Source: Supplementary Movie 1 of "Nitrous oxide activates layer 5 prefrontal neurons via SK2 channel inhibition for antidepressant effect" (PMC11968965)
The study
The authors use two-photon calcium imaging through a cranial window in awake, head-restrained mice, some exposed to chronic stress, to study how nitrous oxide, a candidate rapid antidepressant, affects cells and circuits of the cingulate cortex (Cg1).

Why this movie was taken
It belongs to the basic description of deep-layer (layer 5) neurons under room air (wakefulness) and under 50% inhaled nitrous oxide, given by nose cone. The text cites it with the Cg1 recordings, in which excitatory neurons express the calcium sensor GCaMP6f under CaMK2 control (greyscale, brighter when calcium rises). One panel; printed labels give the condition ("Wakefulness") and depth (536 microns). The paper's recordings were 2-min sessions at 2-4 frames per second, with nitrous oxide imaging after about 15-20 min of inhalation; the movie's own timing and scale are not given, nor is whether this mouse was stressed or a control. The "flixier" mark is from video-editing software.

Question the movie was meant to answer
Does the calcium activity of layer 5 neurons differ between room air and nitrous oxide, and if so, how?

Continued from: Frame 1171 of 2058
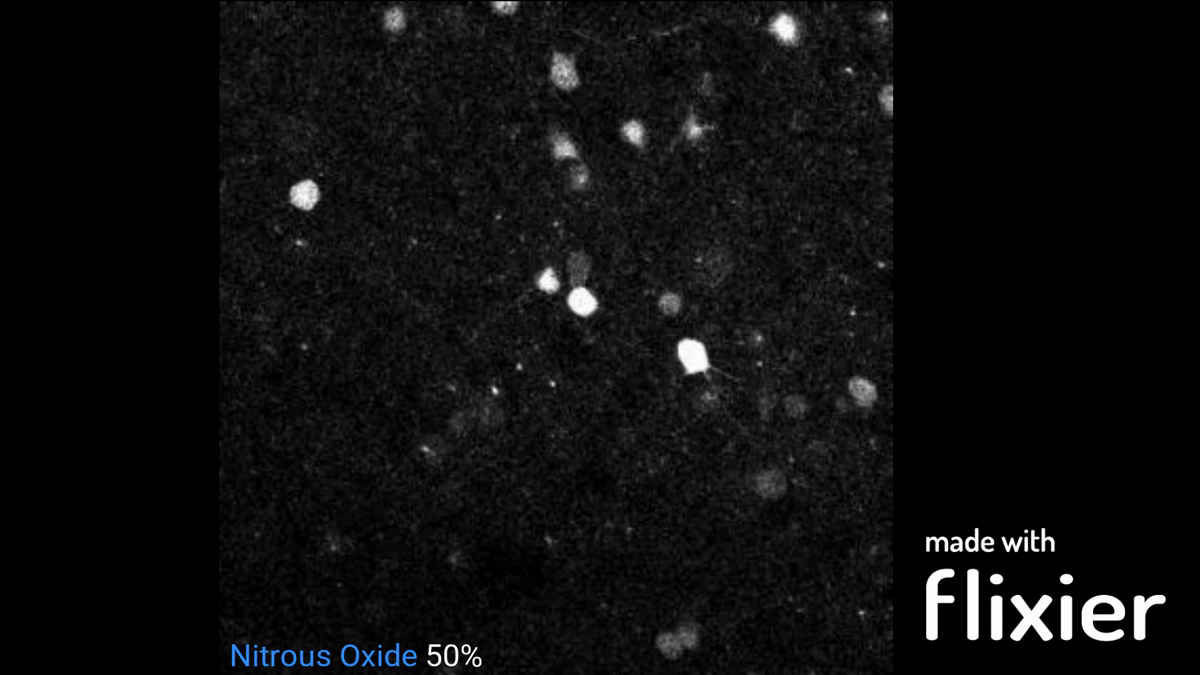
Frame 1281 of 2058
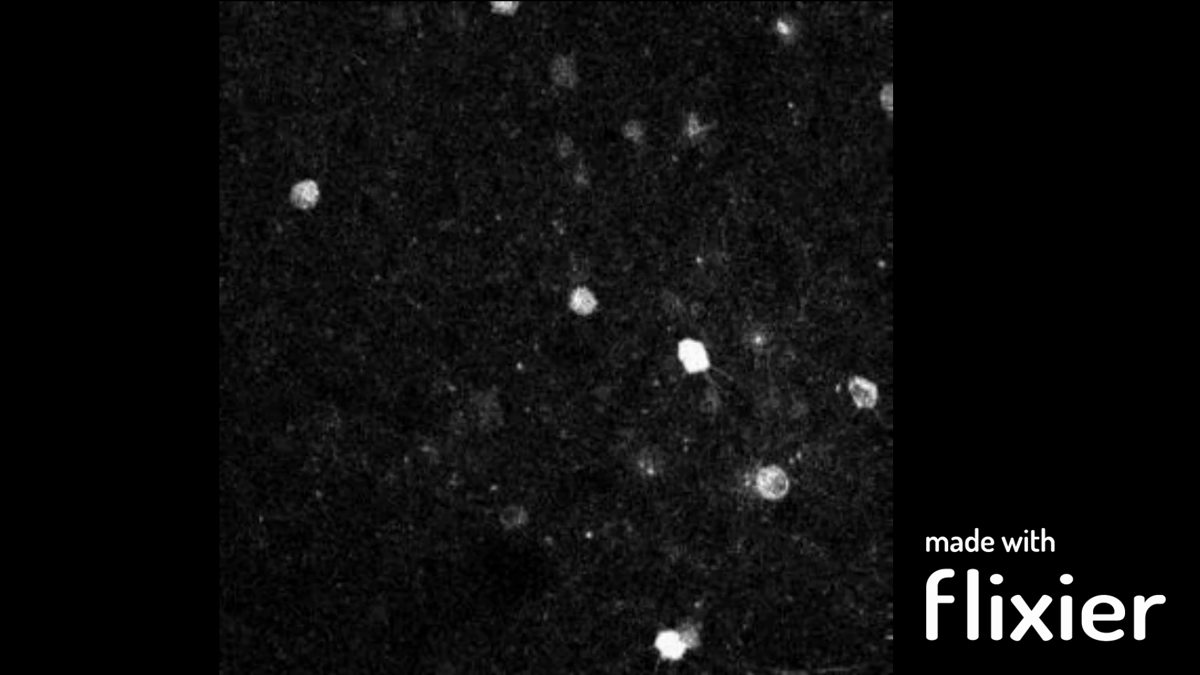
Under presumed continued nitrous oxide (the label has gone), the layer 5 population keeps changing its active members. The soma that had just risen beside the central pair fades quickly. As it does, the pair's dim member flares briefly, along with the star-shaped cell, the round soma near the multipolar cell, the distant soma, the cell cut by the field edge and a small soma far below, so a weak shared input is likelier than a local exchange. The upper somata then decline slowly, probably as firing tapers. Midway, a soma touching the saturated neighbour and several previously inconspicuous cells brighten, then fade, suggesting short firing episodes spread over more of the population than any one moment shows.

The saturated neuron dims, then surges again with fine dendrites visible, while one of the distant pair rises well above its partner. By the end, a round soma in the cluster and another near the field edge brighten too, partly overlapping this second surge; shared excitation could link them. Both now show darker nuclei, as expected when calcium lights cytosolic sensor, so their earlier filled look did not mean inactivity. Refocusing may sharpen these rims, but the central soma dims meanwhile, so a uniform gain increase is unlikely.

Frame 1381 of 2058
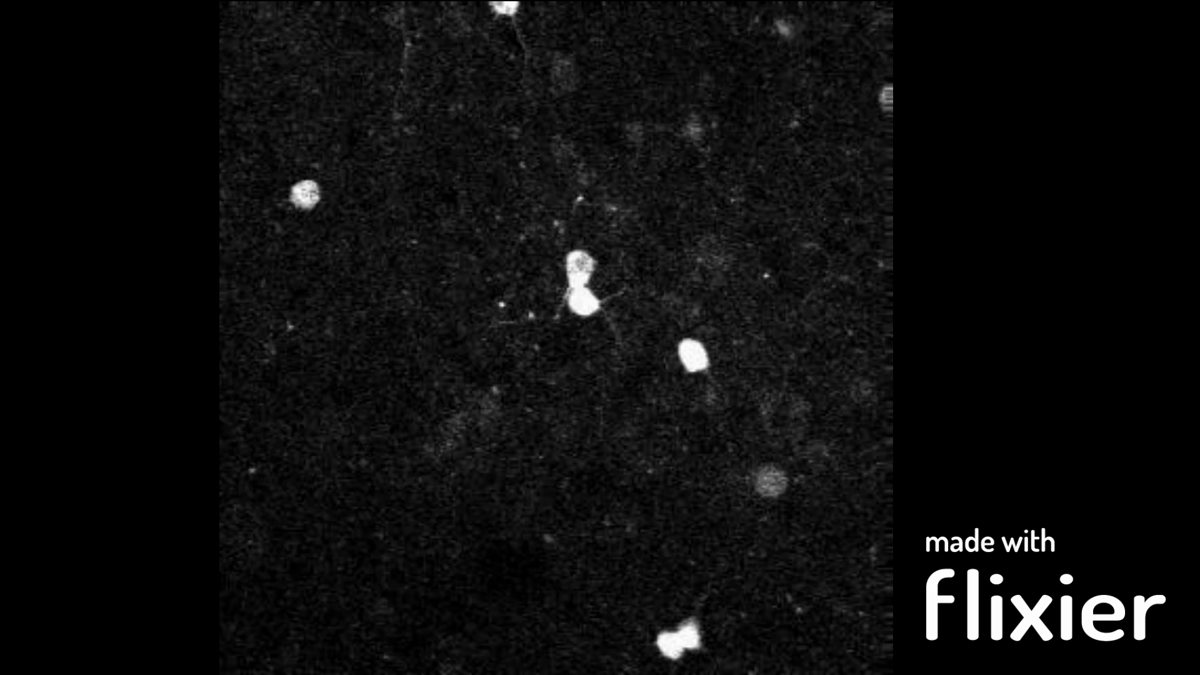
Under presumed nitrous oxide, the layer 5 population passes from one recruited group to another through a quieter phase. As the cell near the field edge fades fast, a star-shaped neuron beside the saturated one flashes with radiating dendrites, and the round soma peaks. The dendrites darken before that small soma, again fitting faster clearance in thin processes. The round soma fades far more slowly and evenly; tapering firing or sensor and calcium lingering in its nucleus could explain that.

The central soma sinks, then surges. Its touching partner follows, with dendrites now visible around the pair, while the distant soma across the field brightens and the cell cut by the edge reveals a dendrite. The central and distant cells also rose close together earlier, which hints at recurring shared input. Slight refocusing may help expose dendrites, but the round soma stays dim.

The saturated neuron remains clipped, and both members of the distant pair are now bright, so some cells sustain high calcium, probably through repeated firing, while others take turns.

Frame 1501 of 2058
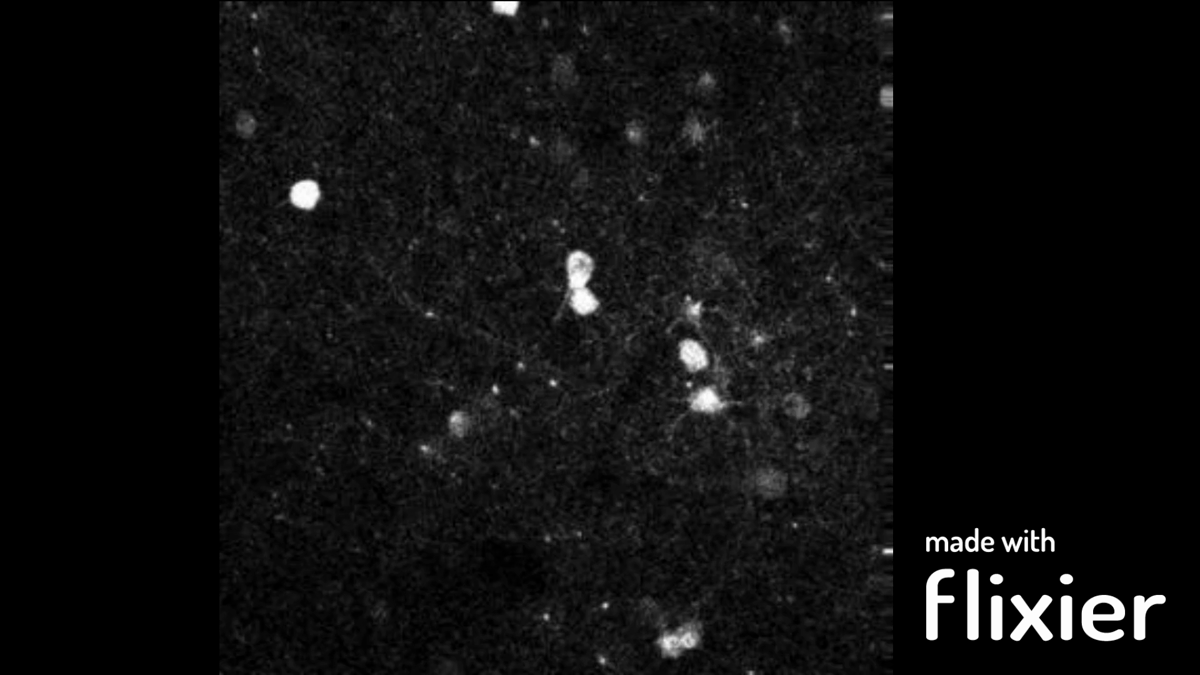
Under presumed nitrous oxide, individual layer 5 neurons fire in separate, repeated episodes before a near-common event at the end. The central soma's touching partner peaks early, then sinks steadily. The central cell stays near saturation, dimming only slightly, and the distant soma across the field climbs early and stays clipped, as does the neighbour. These sustained signals probably reflect repeated firing, but the distant pair fades, one member well before the other, so even a long active phase can end.

Meanwhile the round soma near the multipolar cell, an upper soma and a small edge cell beside the distant soma rise in turn and weaken. A cell close beside the neighbour brightens and dims.

Within a few images at the end, this cell surges with radiating dendrites and the central partner rebounds. The faded member of the distant pair also turns upward, while another small soma and fine neurites light up. Because the pair lies far from the others, shared input reaching scattered cells explains this better than a purely local source, with spikes or synaptic input bringing calcium into dendrites. Slight refocusing may expose some neurites, but hardly explains the partner's large swing beside a stable neighbour.

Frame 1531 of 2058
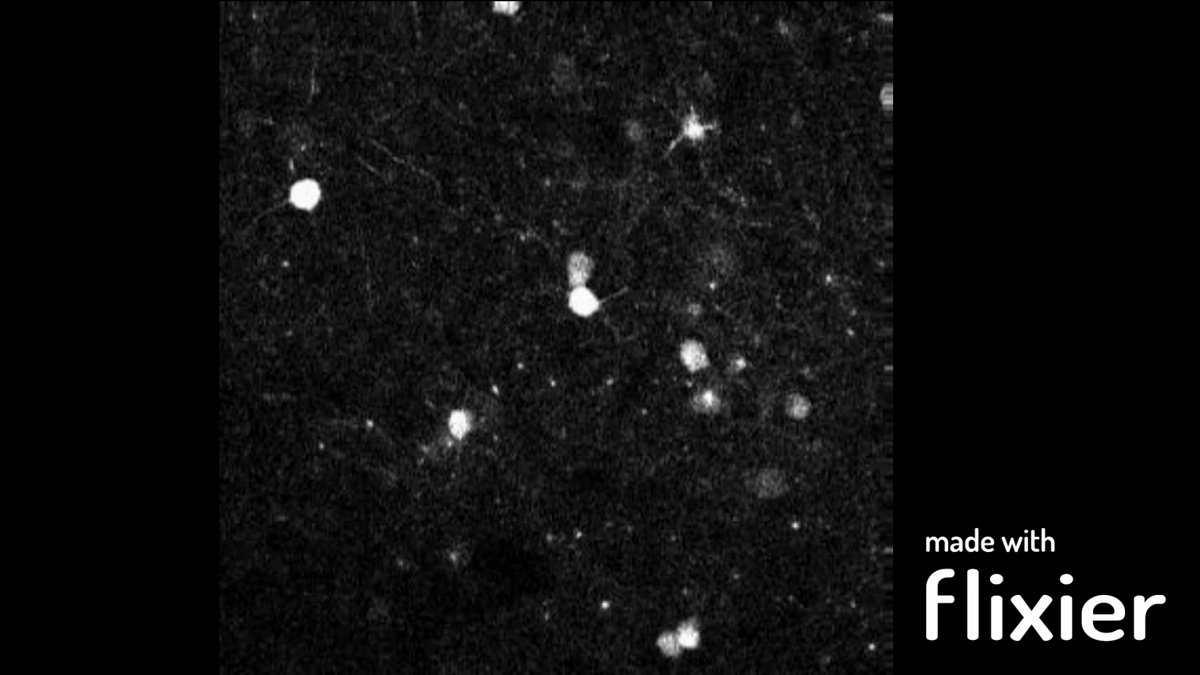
Under presumed nitrous oxide, the shared event spreads to further layer 5 cells as its first participants wind down. The neuron with radiating dendrites loses them first, then its soma dims. Meanwhile a small soma of the cluster, bright when this recording opened, and the star-shaped cell rise almost together, and one of the distant pair keeps climbing. The cluster soma's episode is brief, while the star-shaped cell and its dendrites stay lit, so cells sharing an onset differ in how long they fire.

The cluster soma first brightens as a rim, then fills and fades as a disc brighter at its centre. This cell's nucleus probably contains sensor that reports calcium arriving from the cytosol, so a dark nucleus need not mean exclusion, as I assumed earlier. How much the nucleus lags by itself is uncertain: in cultured hippocampal neurons, calcium crosses the nuclear envelope without measurable delay [PMC1950097].

At the end, the central pair's lower member, which had dimmed a little, returns to saturation with a dendrite visible while its partner keeps sinking. A neuron across from the cluster and neurites over much of the field brighten then too. This resembles the earlier second wave and hints at shared input, though a small focal shift may expose some neurites.

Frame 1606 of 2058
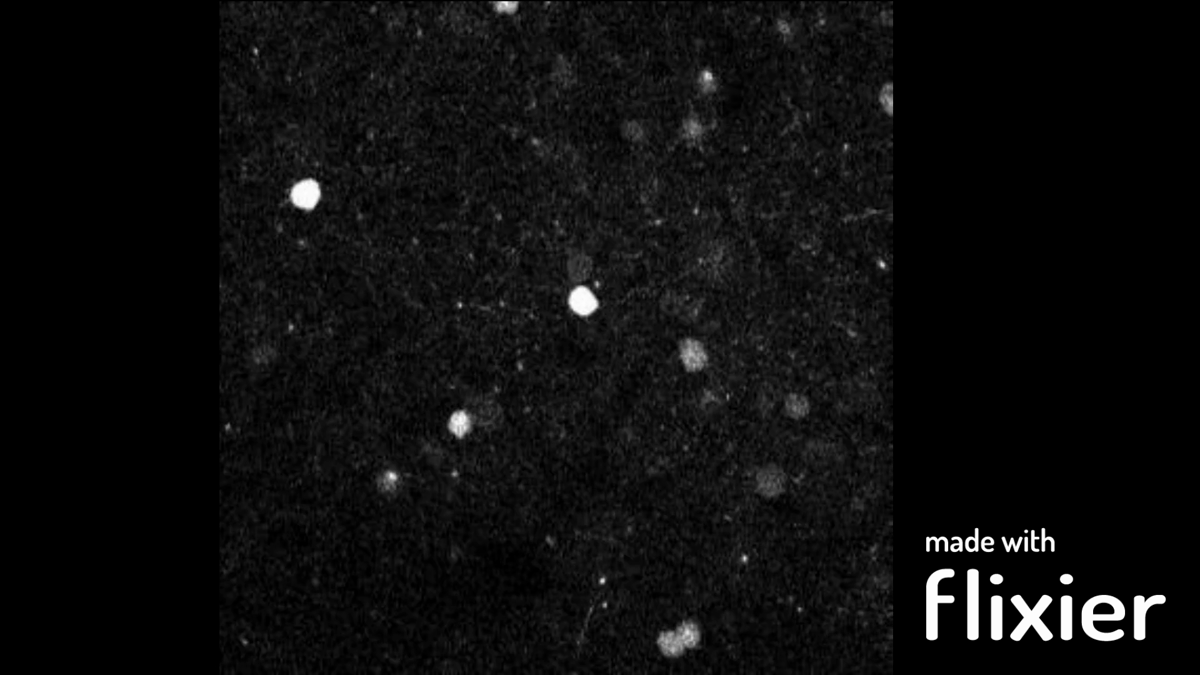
Under presumed nitrous oxide, the layer 5 population settles after the last wave into shorter, more scattered firing, while a few cells hold high calcium. The star-shaped cell loses its dendrites before its soma dims, and the field's neurites thin out, as expected when shared drive wanes. The central pair's upper member sinks smoothly until barely visible while its touching partner stays clipped, so the loss is specific to that cell; tapering firing and slow nuclear calcium clearance may both contribute. The neighbour also leaves saturation and fades, whereas the cell across from the cluster stays bright.

Midway there is a smaller group of onsets. A ring-shaped soma appears beside the neighbour and vanishes, and then a cell at the field edge rises strongly. Around the same time the small cluster soma, the cell cut by another edge and a small ring beside the neighbour re-fire. Later a ring beside the steady bright soma and a small soma nearby follow together, and another rises last near the star-shaped cell. Small focal shifts could expose some of these, but adjacent somata barely change, favouring brief firing. One of the distant pair also brightens, then falls back level with its partner. Weak input reaching different cells at slightly different times could explain this sequence.

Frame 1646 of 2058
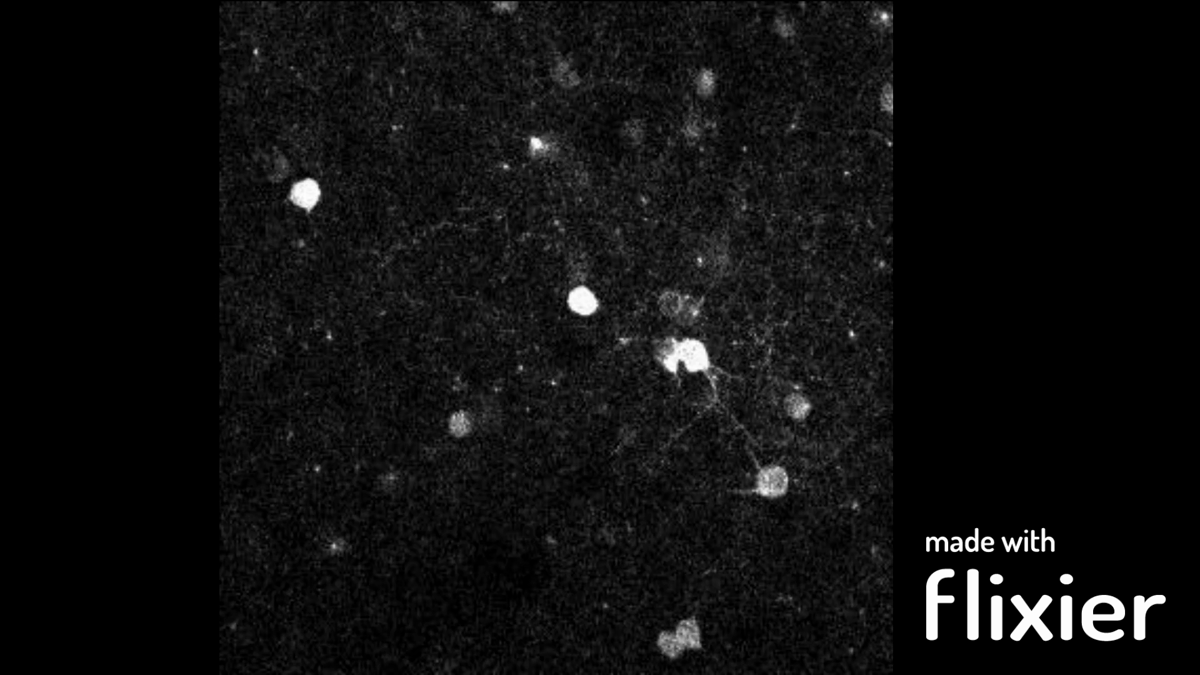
Under presumed nitrous oxide, the layer 5 population leaves scattered firing for a new wave centred on the central pair's neighbour. That cell jumps first and its emerging dendrite brightens, then it dips slightly before climbing back to saturation. A ring-shaped cell beside the clipped distant soma is seen at the moment of this first jump and fades soon after; their timing may be chance. The small cluster soma brightens during the dip, and the cluster's round soma follows as a ring with short processes. By the end, a soma touching the neighbour surges, a ring-shaped cell emerges just above it and branching dendrites spread between it and the cluster. Spikes or synaptic input probably carry calcium into those branches. Local excitation or shared input could explain the stepwise recruitment, but the long neurite reaching the round soma does not prove contact.

The wave is selective: the cell across from the cluster keeps dimming and the distant pair is low, with at most one member starting to rise, though a cell near the upper field also flares. Refocusing may reveal some neurites, but not the matched neighbour's return to saturation.

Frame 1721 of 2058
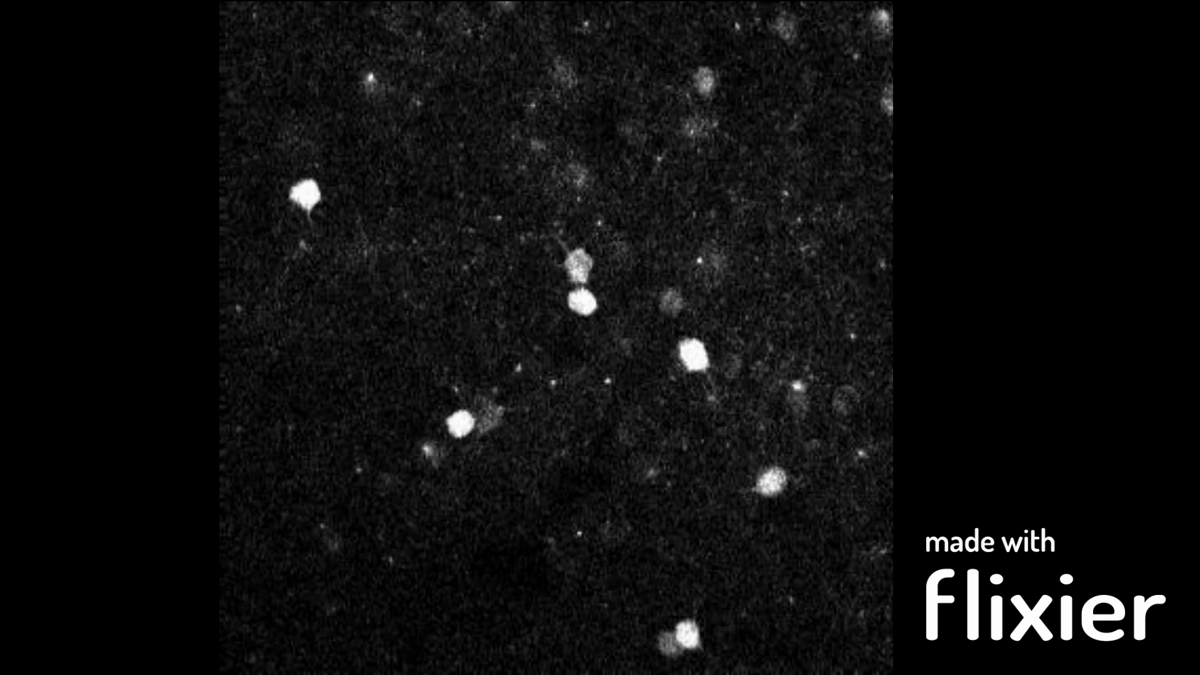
Under presumed nitrous oxide, the layer 5 wave peaks and spreads before breaking up into separate cell episodes. The cluster's round soma saturates, the ring-shaped cell above the neighbour brightens and fills in, and dendrites of the round soma and the neighbour light strongly. The multipolar cell near the upper field flares with its dendrites, one of the distant pair rises, and fine neurites appear across the field at about the same time, so shared input probably reaches beyond this local group. The neurites and the soma touching the neighbour then darken quickly, while the ring-shaped cell fades more slowly; faster clearance in thin processes, with some refocusing, could explain part of this order.

The neighbour stays clipped, but the round soma dims, rebounds and dims again, suggesting renewed firing. The cell across from the cluster, which had been dimming, reverses and climbs to saturation, while the distant soma stays clipped. One of the distant pair remains bright beside its dim partner. Finally, the central pair's upper member lights up as a rim with a thin process visible, so its earlier fading was a pause in activity, not lasting silence.

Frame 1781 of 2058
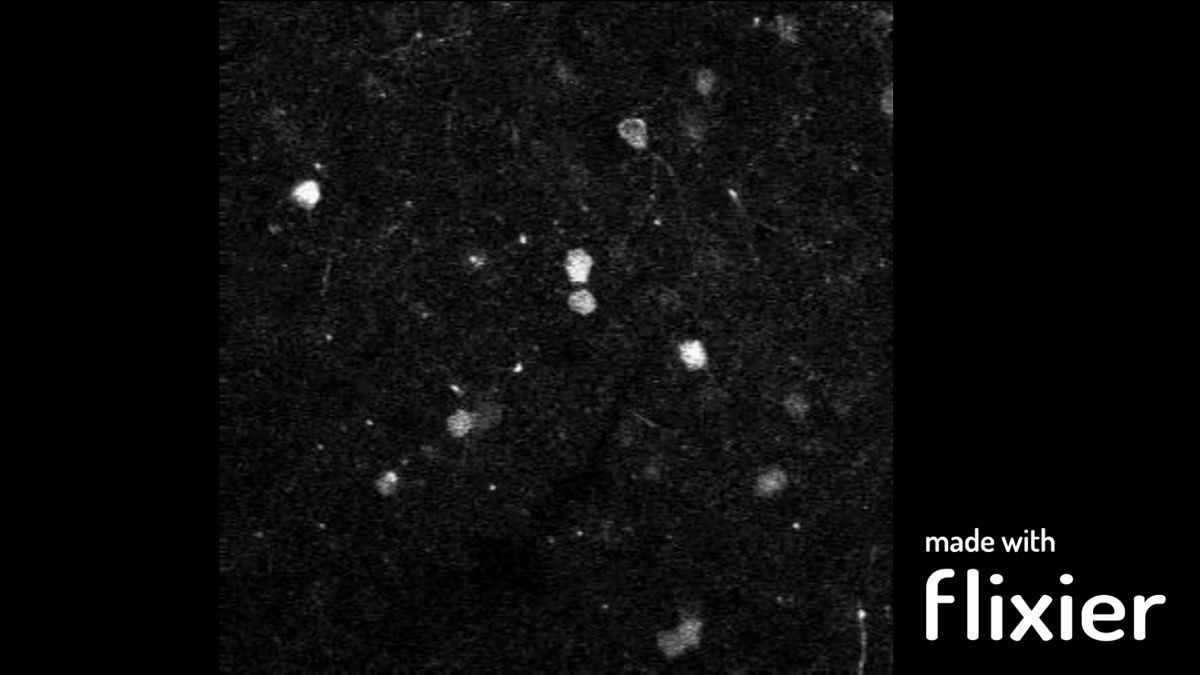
Under presumed nitrous oxide, long-lasting calcium signals wane in several layer 5 neurons while others fire short episodes. The central pair's lower member, the cell across from the cluster and the cluster's round soma dim gradually, the distant soma begins to, and the distant pair's bright member falls close to its partner's level. Tapering firing with slow calcium clearance probably explains this. The pair's upper member sinks too, then surges abruptly to saturation before easing back, which argues against bleaching or a uniform loss of signal.

Early in the interval a few small cells start close together: a ring-shaped soma beside the neighbour flashes and vanishes, the small cluster soma re-fires, and a cell touching the neuron across from the cluster rises and fades. A small soma beyond that pair brightens more slowly and outlasts them. Weak shared input could link these onsets.

At the end, the round soma near the multipolar cell, silent for many images, re-emerges abruptly as a ring with a thin process, along with separate neurites. This may begin another wave through shared input, but steady somata dim slightly at the same moment, so a focal shift could also expose the fine structures.

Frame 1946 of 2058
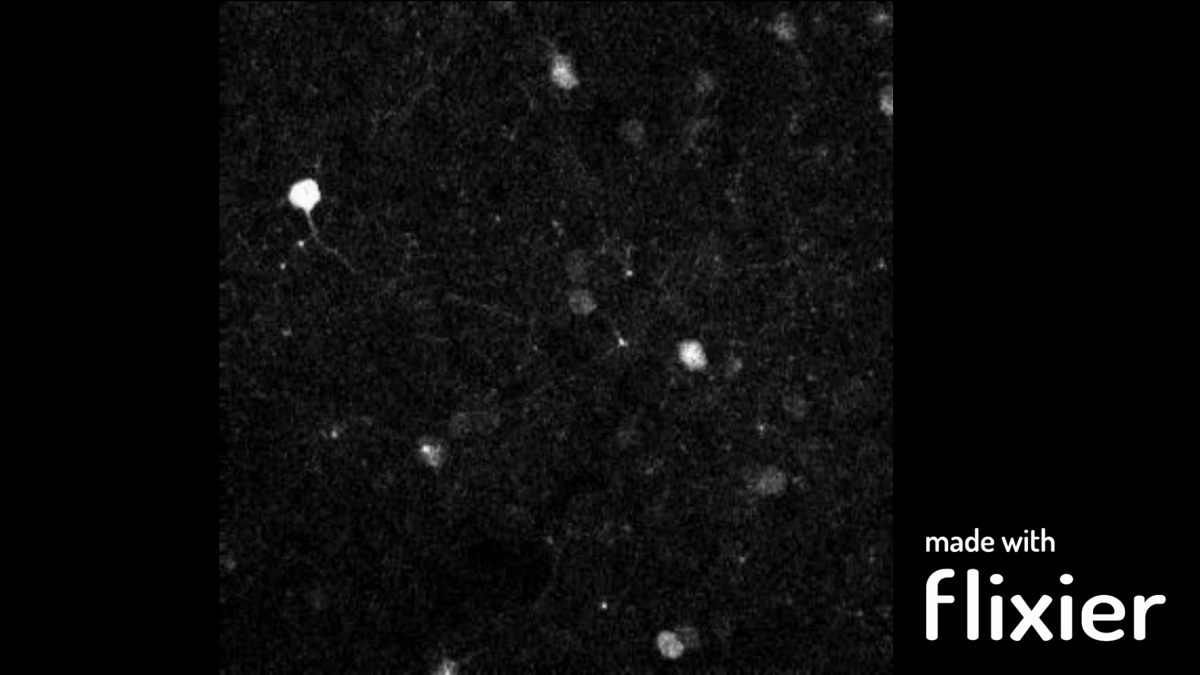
Under presumed nitrous oxide, the layer 5 population hands activity to a new set of neurons. The round soma near the multipolar cell fades almost at once and the central pair sinks to a faint level, upper member first, so the wave I suspected does not follow directly. One member of the distant pair then brightens and stays bright.

Next the central pair's neighbour returns to saturation with a spray of dendrites. Within a few images the cluster's round soma and an upper soma rise sharply, and the multipolar cell starts to climb with its dendrites. This near-coincidence of separate cells again hints at shared input. The round soma and upper soma fade, while the multipolar cell rises in further steps. A ring-shaped soma beside the neighbour fires two brief episodes.

The distant soma across the field first dims, then climbs to saturation as a long process lights up with it, probably because repeated spikes carry calcium into a dendrite. Neurites elsewhere appear as well. Slight refocusing may expose some, but not that soma's surge: the central pair stays faint and the multipolar cell is already losing its dendrites.

